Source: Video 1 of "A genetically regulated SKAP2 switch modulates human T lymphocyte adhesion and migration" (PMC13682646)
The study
The authors ask what SKAP1 and SKAP2 do in human T cells. They use CRISPR-Cas9 to remove one or both proteins from primary CD4+ T cells from blood donors, then compare the cells' adhesion and movement with controls.

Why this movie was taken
It is the control in a 3D migration assay; companion movies show SKAP1-knockout and SKAP2-knockout cells. Activated T cells, cultured for about 7 days, were embedded in a bovine collagen type I gel (1.5 mg/ml) in a chemotaxis chamber and left overnight before filming. The caption says basal motility, which we take to mean no chemoattractant (SDF-1) was added. The exact control treatment is not stated. Single panel, greyscale transmitted light, no fluorescent marker. One image every 40 s for 1 h, shown at 7 frames per second (280 times real speed). No clock is printed. Scale bar 100 µm.

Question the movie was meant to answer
How much, and in what way, do control T cells move in a collagen gel under basal conditions?

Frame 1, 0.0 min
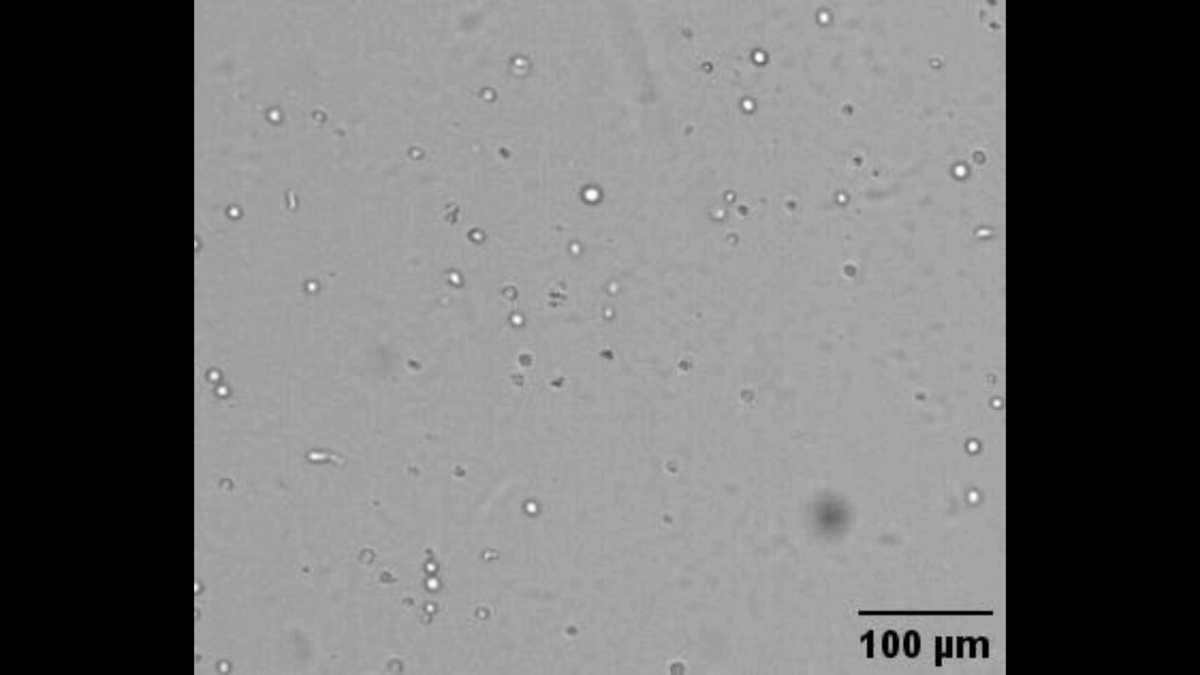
Activated human CD4+ T cells sit scattered through a collagen I network whose fibres are not resolved here. T cells crawl in an amoeboid way: actin polymerisation pushes the front forward, while myosin II contraction squeezes the nucleus through gaps and retracts the rear, or uropod. In other collagen gels, blocking several integrins at once left the number, speed and paths of migrating T cells unchanged (PMC2276041), yet human CD8+ T cells moved faster where collagen let them adhere (PMC12994749), so how much grip they need is unsettled. SKAP1, with its partner ADAP, links T cell receptor signalling to integrin activation (PMC2845813), which makes it reasonable to ask whether SKAP1 and SKAP2 matter in a gel. These control cells set the baseline; with no chemoattractant presumed, any movement should reflect their intrinsic drive.

At this moment most cells are round and roughly 10 µm across, with no obvious front or rear, so they are probably resting, between bouts of crawling or unable to polarise. A minority are elongated, most clearly a cell in the lower left, nearly 30 µm long with a thin extension at one end, as expected of a polarised T cell. Differences in brightness may partly reflect depth in the gel, and some small dark bodies may be dead cells or fragments. Shape only suggests which cells are motile; a single frame cannot show movement.

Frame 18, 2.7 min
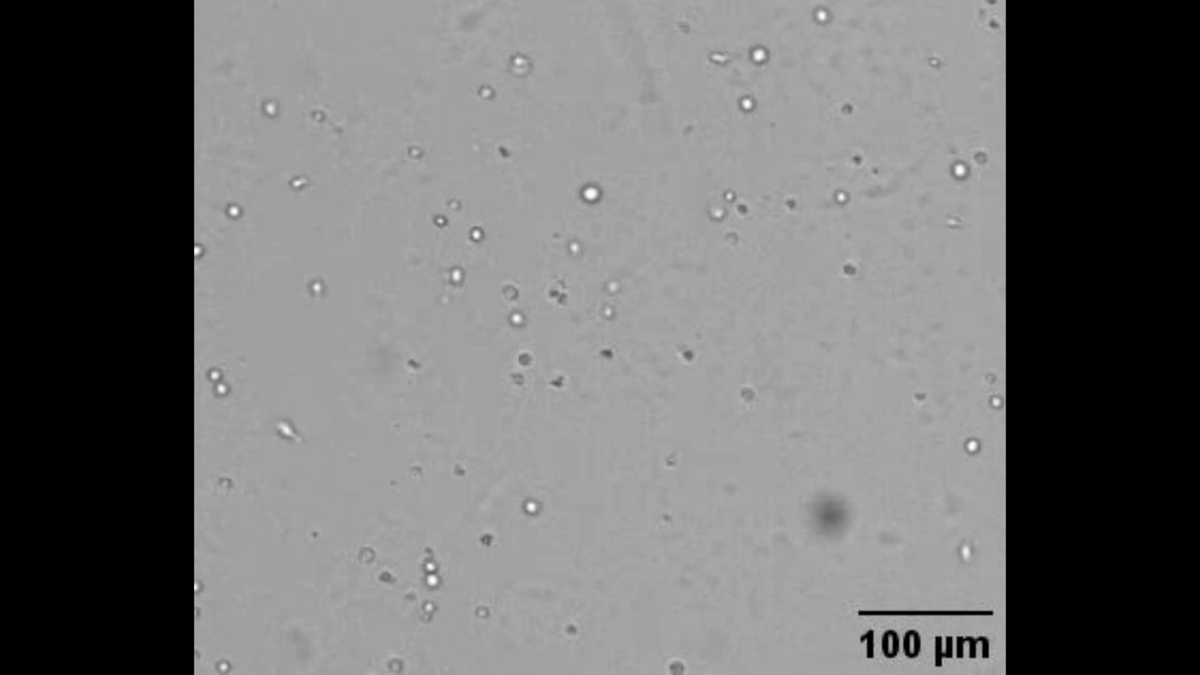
A minority of these T cells are crawling fast without added chemoattractant, while most hold their place. The elongated cell at lower left shifts about 30 µm, roughly 12 µm/min, in the range known for amoeboid leukocytes. Its thin extension trails, so it is the rear, or uropod. The cell also turns: its body bunches up with the tail still pointing along the old path, re-extends on a new diagonal, then shortens. Probably actin builds a new front between fibres and myosin II then pulls in the rear.

A round cell near the right edge elongates and travels about 40 µm, so roundness did not reliably mark resting cells as I suggested; it may have been pausing or seen end-on. Several other cells move 10–25 µm in different directions, which argues against gel drift and fits undirected, intrinsic motility. Two touching cells also separate, though which of them moved is unclear. The stationary majority may be pausing, trapped or non-viable.

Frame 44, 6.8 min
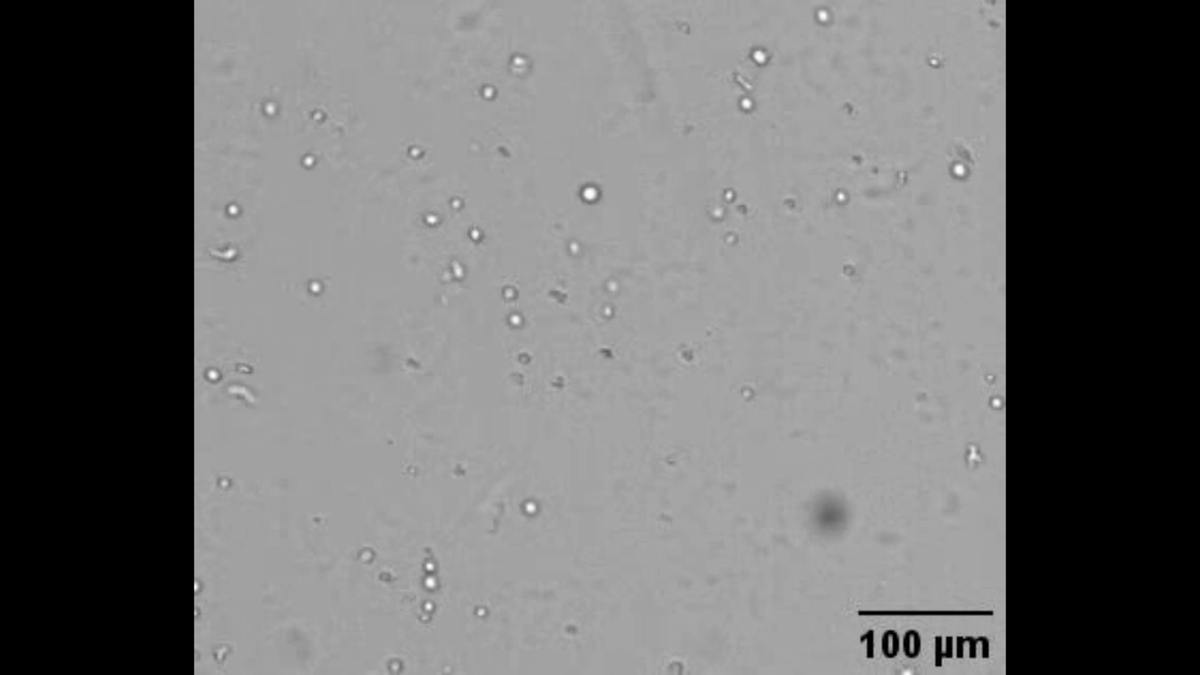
The motile T cells are running a repeating polarity cycle while most neighbours hold still. The lower-left cell advances another 45 µm or so (about 11 µm/min) but not smoothly: it bunches up, splits its front into two prongs, loses one and becomes compact, then stretches and curves again. Competing actin-driven protrusions probably probe separate gaps, with myosin II hauling the rear in once one wins.

Shape follows this cycle. A cell at upper left crawls about 18 µm elongated, then rounds up, while a cell near the right edge, stationary and round until 6.1 min, sprouts several protrusions within 40 s. Some round cells are therefore paused, not incapable. A dark body at lower centre also elongates and moves, so darkness did not reliably mark the dead cells I suggested.

One of two touching cells at far left crawls around its stationary partner and leaves, while another enters the field heading inward. Paths still share no direction, consistent with intrinsic motility.

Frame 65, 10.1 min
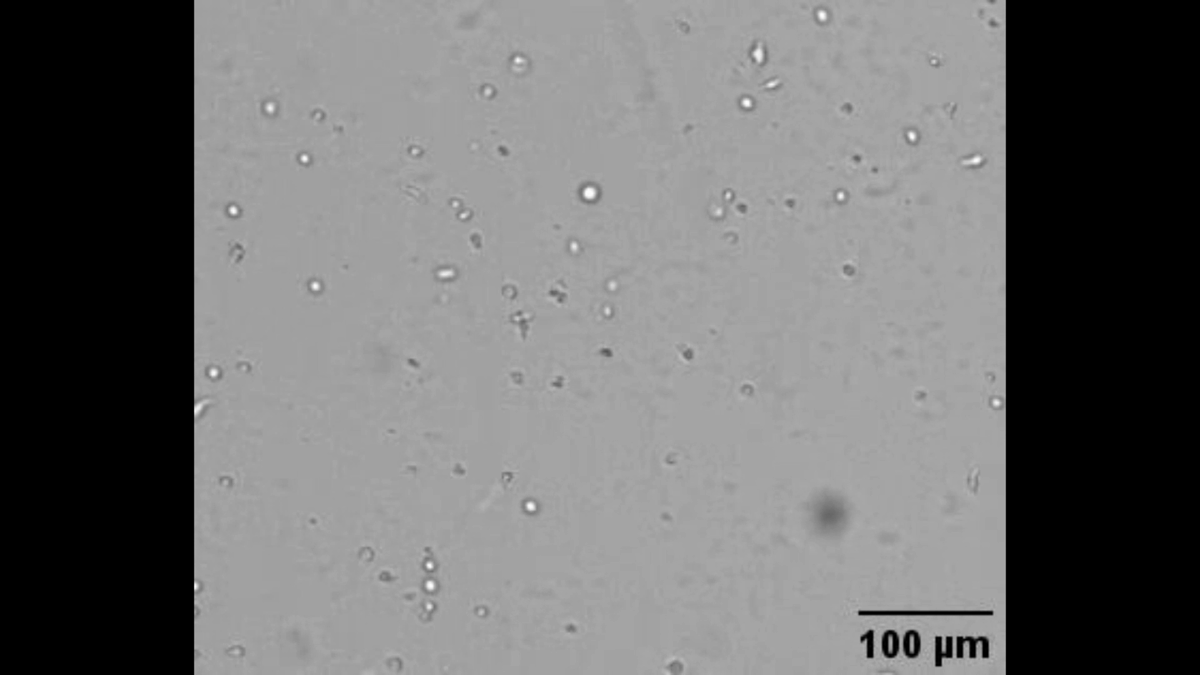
More resting T cells enter the crawling cycle, but polarising does not guarantee travel. Near the upper centre-left, a round, stationary cell throws out irregular protrusions by 8.5 min, is elongated by 9.0 min and crawls about 25 µm. Left of centre, a dark, round cell that had not moved stretches out by 8.8 min toward a bright round neighbour about 30 µm away, and the two overlap as one pronged body by 10.1 min. The right-edge cell that sprouted earlier alternates between stretched and multi-pronged shapes, advancing about 20 µm. By contrast, a curved cell at far left becomes compact, then lobed, gaining only about 10 µm; competing fronts probably pulled it in different directions.

Polarity also resets on the spot: one elongated cell rounds up by 8.5 min, then extends along a new axis. This suggests rounding can let a cell abandon one actin-rich front and build another.

At upper right, two cells crawl about 30 µm, and one ends rounded. A cell at lower centre moves similarly beside a faint streak, possibly a collagen bundle or path. Meanwhile, many neighbours stay fixed, so the gel itself is not carrying the cells.

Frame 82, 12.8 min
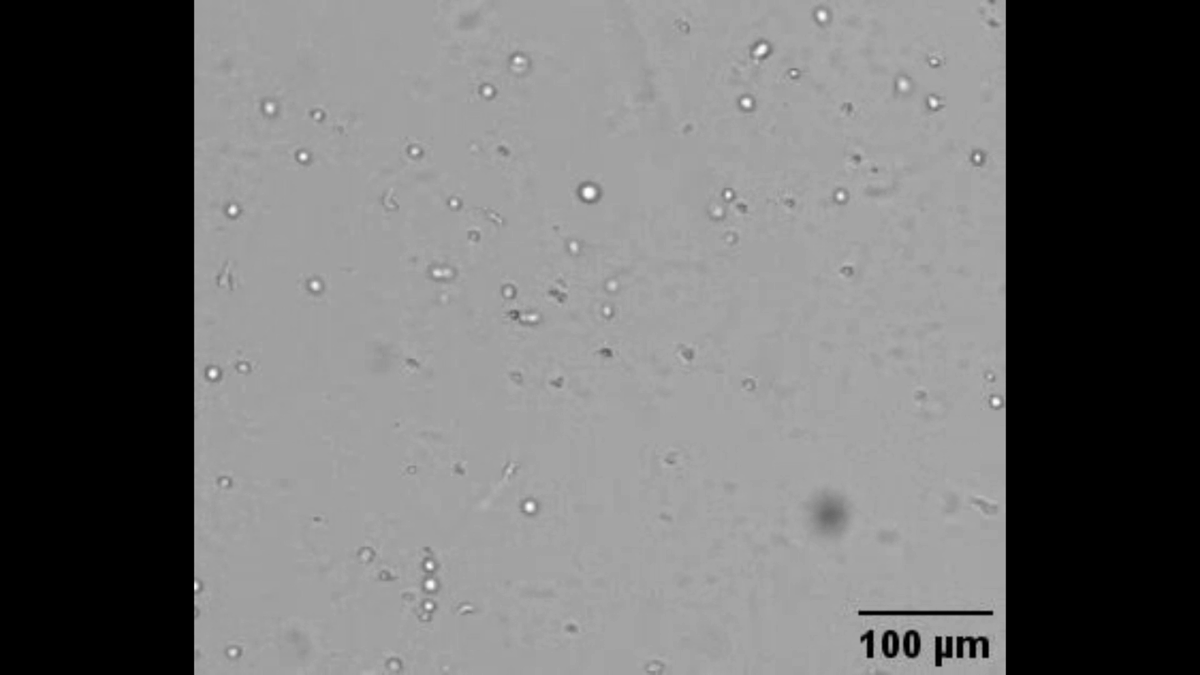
The motile pool turns over, with some T cells stopping as others start. Near the upper right, an elongated cell rounds up on the spot by 12.3 min, while a neighbour crawls about 40 µm, covering most of that after 11.8 min. A round, stationary cell at lower left polarises by 12.3 min and shifts about 12 µm. One of two touching cells left of centre crawls away from its stationary partner, and another leaves the field at the left edge.

Competing fronts do not always stall a cell: the lobed far-left cell now gains about 20 µm while still forked, perhaps straddling a fibre. The right-edge cell compacts, then extends along a new axis, again resetting polarity through a rounded state.

The bright cell left of centre that had rounded up and re-extended now narrows at its waist into two joined lobes by 11.0 min without travelling. A tight gap in the matrix could pinch it, or it could be starting cytokinesis, but the lobes have not parted. The dark and bright cells that met beside it stay in contact.

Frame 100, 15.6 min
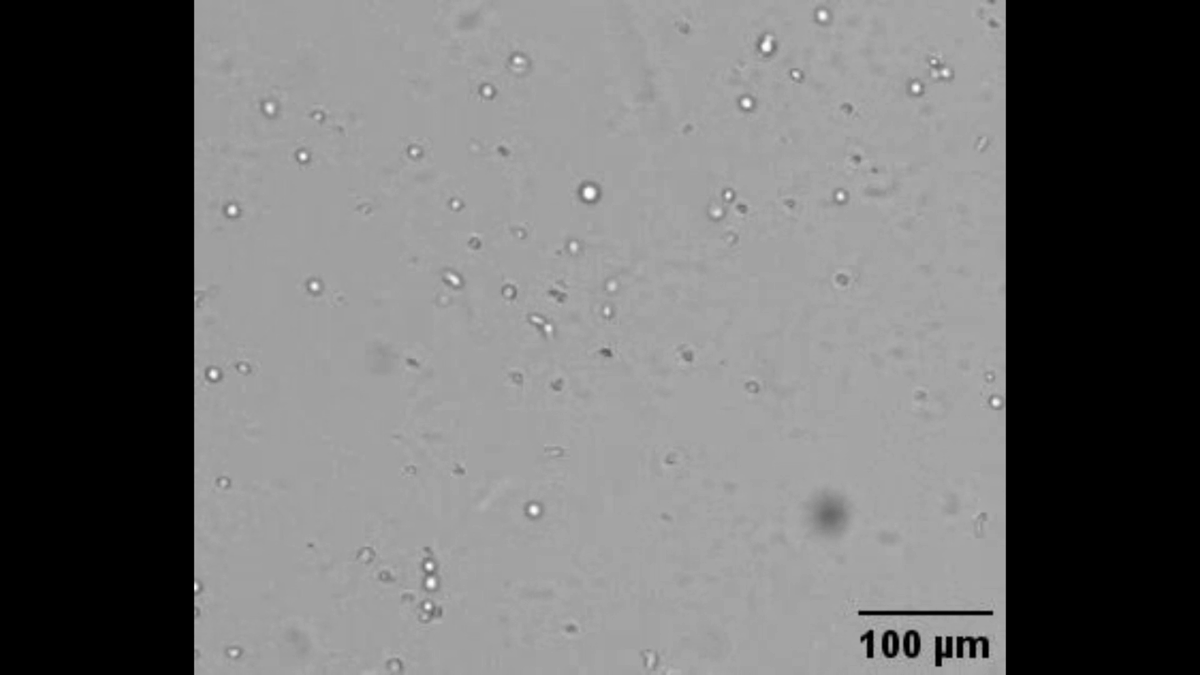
The motile T cells now show how they fit their bodies to the matrix and to each other. The lower-centre cell crawls about 35 µm (about 13 µm/min), compacting and re-extending without stopping. It leaves behind the faint streak, which stays put, so that is a fibre bundle or path rather than part of the cell.

Left of centre, the two-lobed bright body closes into one oval, then turns and shifts about 9 µm. Its waist was reversible, so it was probably one cell changing shape rather than cytokinesis. Near it, the dark and bright cells that had met before 10.1 min line up as one arc about 25 µm long by 15.1 min, then show two lobes again; they are two cells lying over or alongside each other. At upper right, two crawling cells also overlap from about 13.5 min and slide apart by 15.6 min.

The forked cell at far left gains about 25 µm, and the cell near the right edge that had rounded up by 12.3 min elongates and starts moving again after a pause of a few minutes. At lower left, a crawling cell reaches a stationary column of cells. Most other cells stay fixed.

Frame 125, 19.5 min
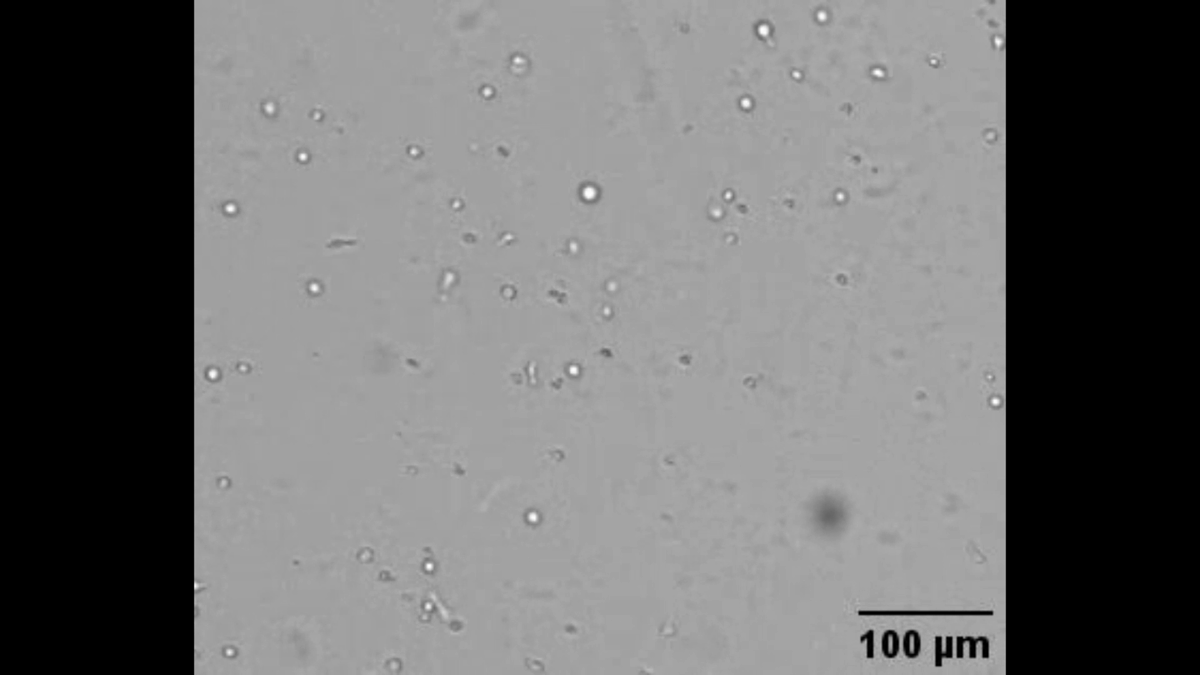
Contacts between these T cells last minutes and then break. The pair left of centre slide alongside each other and part by 17.6 min, about nine minutes after they met. They end about 30 µm apart, having each covered roughly 35–40 µm. One then rounds up while the other stays stretched. Any adhesion between them was therefore reversible, though simply sharing a gap in the matrix could also have kept them together.

The crawler that had reached the base of the lower-left column pauses there, elongates away by 17.6 min and rounds up about 20 µm off. The middle cell of the column, round until about 17 min, then leaves its place and by 19.5 min is stretching past the cell below it. It had been paused, not trapped. A fresh actin front could explain its departure, and a nudge from the visitor is possible, though nothing here tests that.

At upper left, a crawling cell compacts by 18.9 min and re-extends roughly at right angles, again resetting polarity. At upper right, one cell leaves a stationary partner at about 11 µm/min while another crawls about 30 µm the opposite way, so motility remains undirected.

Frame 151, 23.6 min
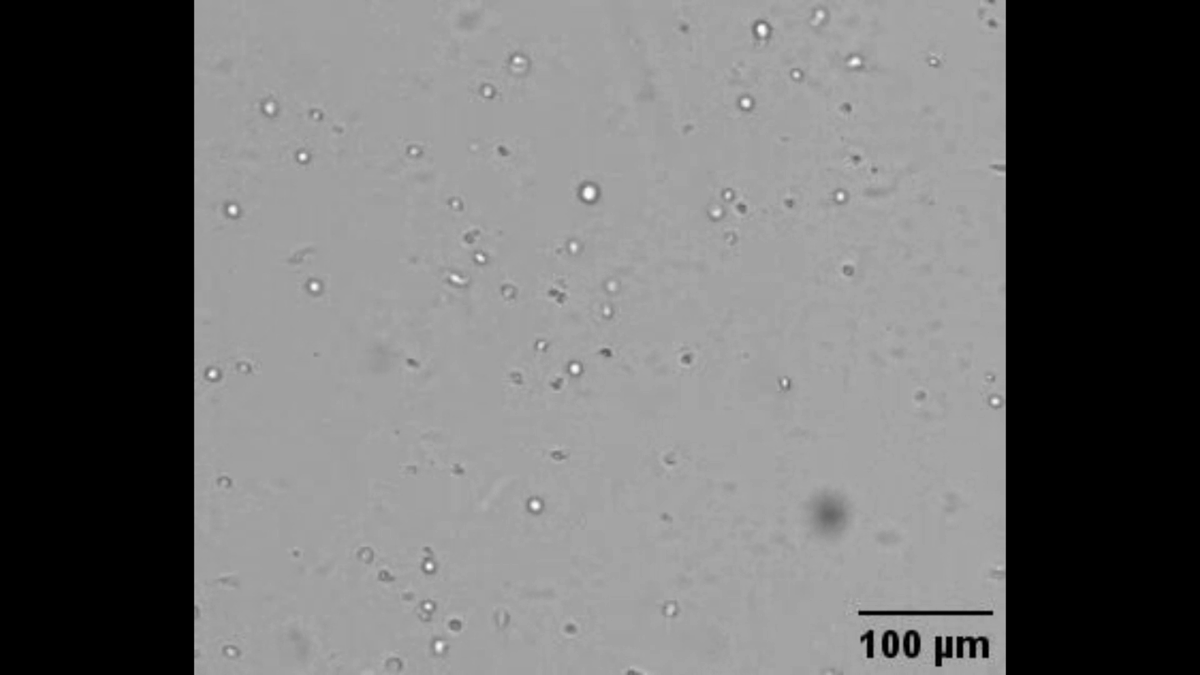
Several T cells finish a crawling bout during this interval, while others start or keep going. At lower left, the stretched cell slides between its stationary neighbours, runs on about 30 µm and compacts, confirming that it was squeezing past them. The stretched member of the pair that parted left of centre crawls about 20 µm, then rounds up. Right of centre, a cell covers half of its 25 µm path by 20.9 min, slows and is round by 23.0 min, probably as its actin-rich front collapses.

Rounding is not the only way to change direction, as I had implied: an elongated cell left of centre swings its long axis from near-vertical to near-horizontal while staying elongated, gaining little distance. A side protrusion may have displaced the old front.

Another cell enters from the lower edge and crawls about 40 µm, whereas an upper-left cell travels about 30 µm, fading as it probably changes depth. A round cell at the right edge polarises by 21.6 min. Most others still hold their place.

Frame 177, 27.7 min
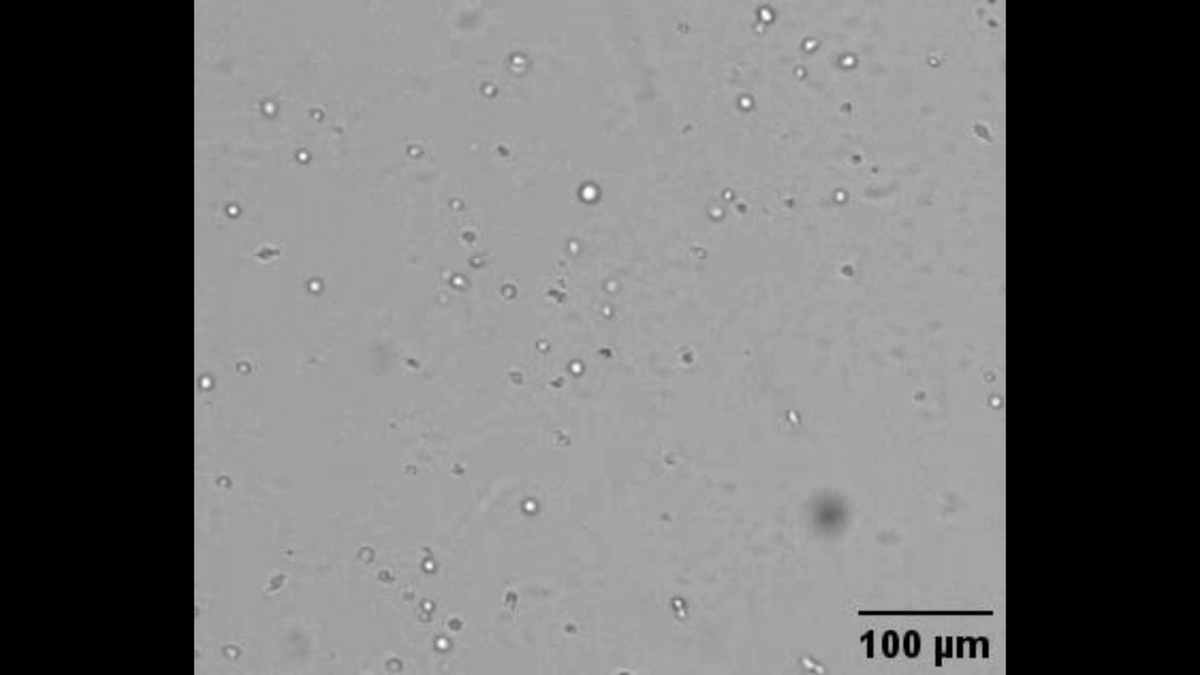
Several compact T cells break symmetry and begin crawling, but the bouts differ greatly in length. A compact cell right of centre elongates within 40 s and travels about 25 µm, bending on the way. Near the upper centre-right, a round cell holds still until about 25.7 min, then covers about 25 µm in two minutes. Two round cells in the lower half also stretch out by 27.1 min. By contrast, a far-left cell elongates by 25.0 min but is round again by 26.3 min, gaining only about 8 µm; its new front probably never stabilised.

The lower-left-edge cell sustains its bout, crawling about 37 µm (about 9 µm/min). The upper-left cell that had faded advances another 25 µm and regains a sharp, pointed outline, supporting movement through depth rather than loss of viability.

At upper right, one cell advances about 12 µm trailing a small tail, probably its uropod. Most neighbours stay fixed.

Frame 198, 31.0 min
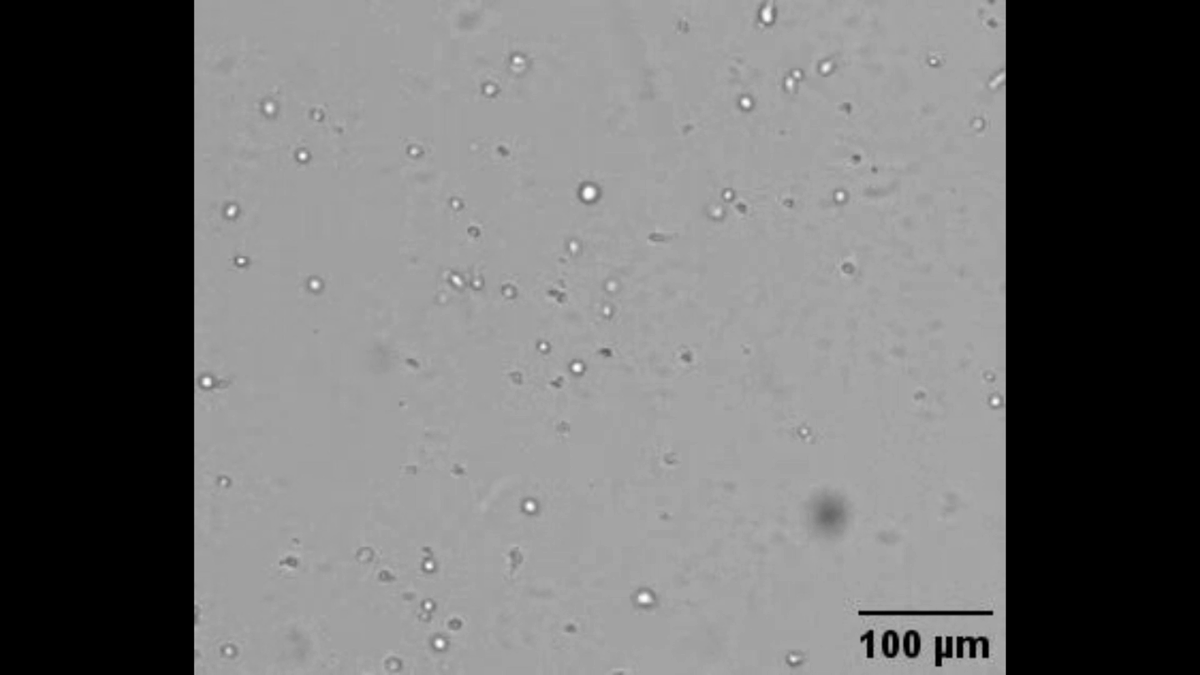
Several crawling bouts end with T cells rounding up, some beside stationary neighbours. The upper-left cell that had faded and sharpened covers most of its last 20 µm by 29.3 min, then compacts. A stretched lower-centre cell crawls about 26 µm (about 8 µm/min) and ends round. Left of centre, another travels about 17 µm, stops next to a stationary cell and rounds by 31.0 min; contact or a tight gap may have stalled its front, or it simply paused. All three end brighter, so brightness probably reflects shape as well as depth.

Other fronts persist: a lower-half cell moves about 29 µm with its narrow rear, probably the uropod, trailing. At far left, a round cell stays put until 29.3 min, then stretches toward a stationary neighbour and reaches it. By contrast, the right-edge cell rounds, briefly stretches and rounds again with little progress, as if its polarity never stabilised. Most other cells stay fixed.

